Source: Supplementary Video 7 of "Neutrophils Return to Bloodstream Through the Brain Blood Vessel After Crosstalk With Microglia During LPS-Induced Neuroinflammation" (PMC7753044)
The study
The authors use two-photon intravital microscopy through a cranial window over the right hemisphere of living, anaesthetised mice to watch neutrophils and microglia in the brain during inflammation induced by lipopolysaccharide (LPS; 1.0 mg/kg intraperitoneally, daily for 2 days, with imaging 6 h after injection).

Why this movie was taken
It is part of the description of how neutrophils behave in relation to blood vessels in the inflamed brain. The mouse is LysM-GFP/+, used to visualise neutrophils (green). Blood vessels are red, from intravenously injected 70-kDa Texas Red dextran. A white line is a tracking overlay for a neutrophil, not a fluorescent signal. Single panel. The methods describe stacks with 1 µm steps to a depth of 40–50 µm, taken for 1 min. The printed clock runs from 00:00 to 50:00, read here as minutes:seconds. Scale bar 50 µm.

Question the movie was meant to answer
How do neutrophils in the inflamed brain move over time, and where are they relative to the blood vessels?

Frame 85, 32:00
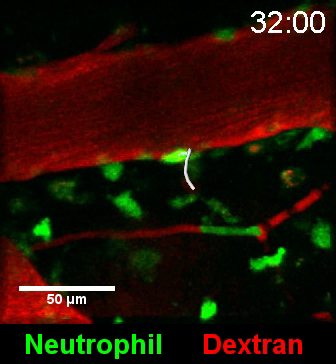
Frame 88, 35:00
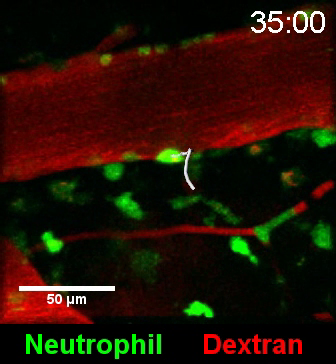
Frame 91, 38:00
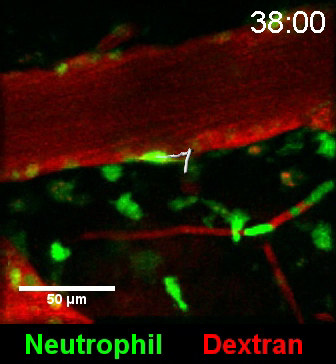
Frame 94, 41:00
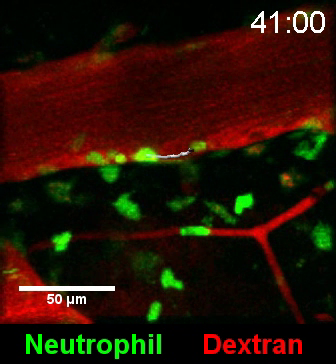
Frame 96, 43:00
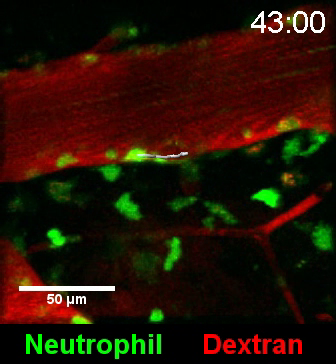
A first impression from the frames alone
A bright rod appears in the capillary exactly where and when a tissue neutrophil overlaps it. Seen: the bright tissue neutrophil reaches the capillary at 36:00 and overlaps it at 37:00. By 38:00 a bright, sharply rod-shaped body lies in the lumen beside it, and a stalk touches the rod at 39:00 before withdrawing. The rod then travels along the capillary. Inference: this may be two cells, one crossing over the tube and one carried in by blood. It could also be a neutrophil entering a capillary from tissue, or contact between luminal and tissue neutrophils across the wall. The full size of the tissue cell favours two cells, but the rod's source was not seen.

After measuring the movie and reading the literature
Two neutrophils pass at one brain capillary
In one event in one movie, a neutrophil in inflamed mouse brain tissue crossed over or under a capillary as a second neutrophil squeezed along inside it, so what looked like a cell entering the vessel is most probably two cells overlapping in a flattened image.

What is missing comes first. Raw z planes are unavailable, stacks are a minute apart, and the rod's arrival was not caught. This is one event in one capillary of one movie; three other movies gave no test.

In this LPS-inflamed mouse brain a tissue neutrophil reaches a thin capillary, overlaps it at 37:00 and continues beyond it. At 38:00 a bright rod lies inside the capillary, and at 39:00 a stalk from the tissue cell seems to stand on it. Did a neutrophil enter the capillary from tissue?

The sequence is real, but the place is not exact. The rod is first seen across the fork, its centre about 11 µm from the tissue cell, with visible plasma between them. It then slides left past the cell at about 11 µm/min.

Size favours two cells. The tissue cell projects to 83-90 µm² before and 75-79 µm² after, a fall of about 10% that counts mildly against full independence. The rod alone is 76-79 µm². A tenth of one cell cannot make another.

So does plasma. The tissue cell leaves dextran bright in 2 of 2 overlapping frames; the rod lowers it in 4 of 4, and an earlier plug inside the same vessel lowers it in 5 of 5. The tissue cell was therefore not filling the lumen at 36-37 minutes. This cannot exclude entry during the next minute, but the cell is whole afterwards.

The events also occur apart, in single cases: one rod at 00:00 without a crossing, and one crossing at about 44-46 minutes without a new rod.

The rod's route is inferred. The lower arm fills with dextran as the rod appears, and empties when it has gone, while an outward-moving plug occupies the upper arm. But the upper arm near the fork brightens in the same frame, the lower arm was dim during the earlier rod, and the rod's tail points into the upper arm. I hold the lower arm only at about 60%. What changed the flow is untested. The stalk is probably the crossing cell's tail; Figure 4A at 40:00 shows none, but contact at 39:00 is not excluded.

The paper's Figure 4A displays both bodies, and neither text nor captions discuss them. Neutrophils crawling in and blocking capillaries, and passing forks, are known from other organs. The first reader's preference for two cells is supported for this event; tissue-to-capillary entry is not. Nothing biologically new remains beyond an n=1 coincidence.

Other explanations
(a) The tissue cell, or part of it, enters the lumen: about 3%. For: timing, stalk, about 10% lower area. Against: a full-sized cell remains, plasma kept beneath it, gap at 38:00, rod first at the fork.
(b) Another tissue neutrophil enters at the fork between frames: about 4%. Cannot be excluded at 1-min sampling; no such body is near the fork at 37:00.
(c) Two cells with real contact across the wall: about 10-15%, included in the two-cell reading. One frame only; Figure 4A at 40:00 shows no stalk. Rod speed is not slowed at 39-40 min (19, 24, 19, 24 px/min). Projection cannot separate contact from overlap.
(d) Two cells, rod through the upper arm: about 35-40% of the two-cell case. For: tail orientation, upper arm brightens too. Against: the outward-moving dim plug.
(e) Splice, bleed-through or display artefact: about 1%. Red under off-vessel green is low; Figure 4A shows both bodies in a separate rendering.

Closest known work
Nearest opened: PMC4192594 (passages): neutrophils crawl in and occlude skin capillaries around S. aureus, strongly deformed, not seen to emigrate. Same: a deformed neutrophil moving in a capillary. Differs: skin, infection.
PMC7220926 (passages): neutrophils pass liver and lymph-node capillary forks; about 20 µm/min in confined channels. Same: passing a fork, similar order of speed. Differs: organ, paired-cell question.
PMC7753044 (source, opened): reverse transendothelial migration into brain vessels; event shown in Figure 4A but not discussed.
PMC11710454 (abstract only): about 2% of cortical capillaries stalled by neutrophils in an Alzheimer model.
PMC4504024 (abstract only): abluminal-to-luminal migration in cremaster venules, what rival (a) would resemble.
PMC6508667: not in the open collection.
Left as new: only the chance coincidence of a tissue cell and a luminal cell at one fork, n=1, without a biological claim.

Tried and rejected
Budding or entry: areas at thresholds 100, 130 and 200 show no loss near a cell's worth, only about 10% at threshold 100. Lumen blocking by the tissue cell: not seen, with the dim plug as positive control. Plasma test on the second crossing: uninformative, since the tube was already dim (48-51 against flanks 37-69). Upstream search for the rod before 38:00: not found; the same search detects the bright tissue cell over the lower arm at 31-33 min. Lower-arm brightening as a specific sign of the route: weakened, because the upper arm brightens in the same frame. Summed GFP not used because of saturation.

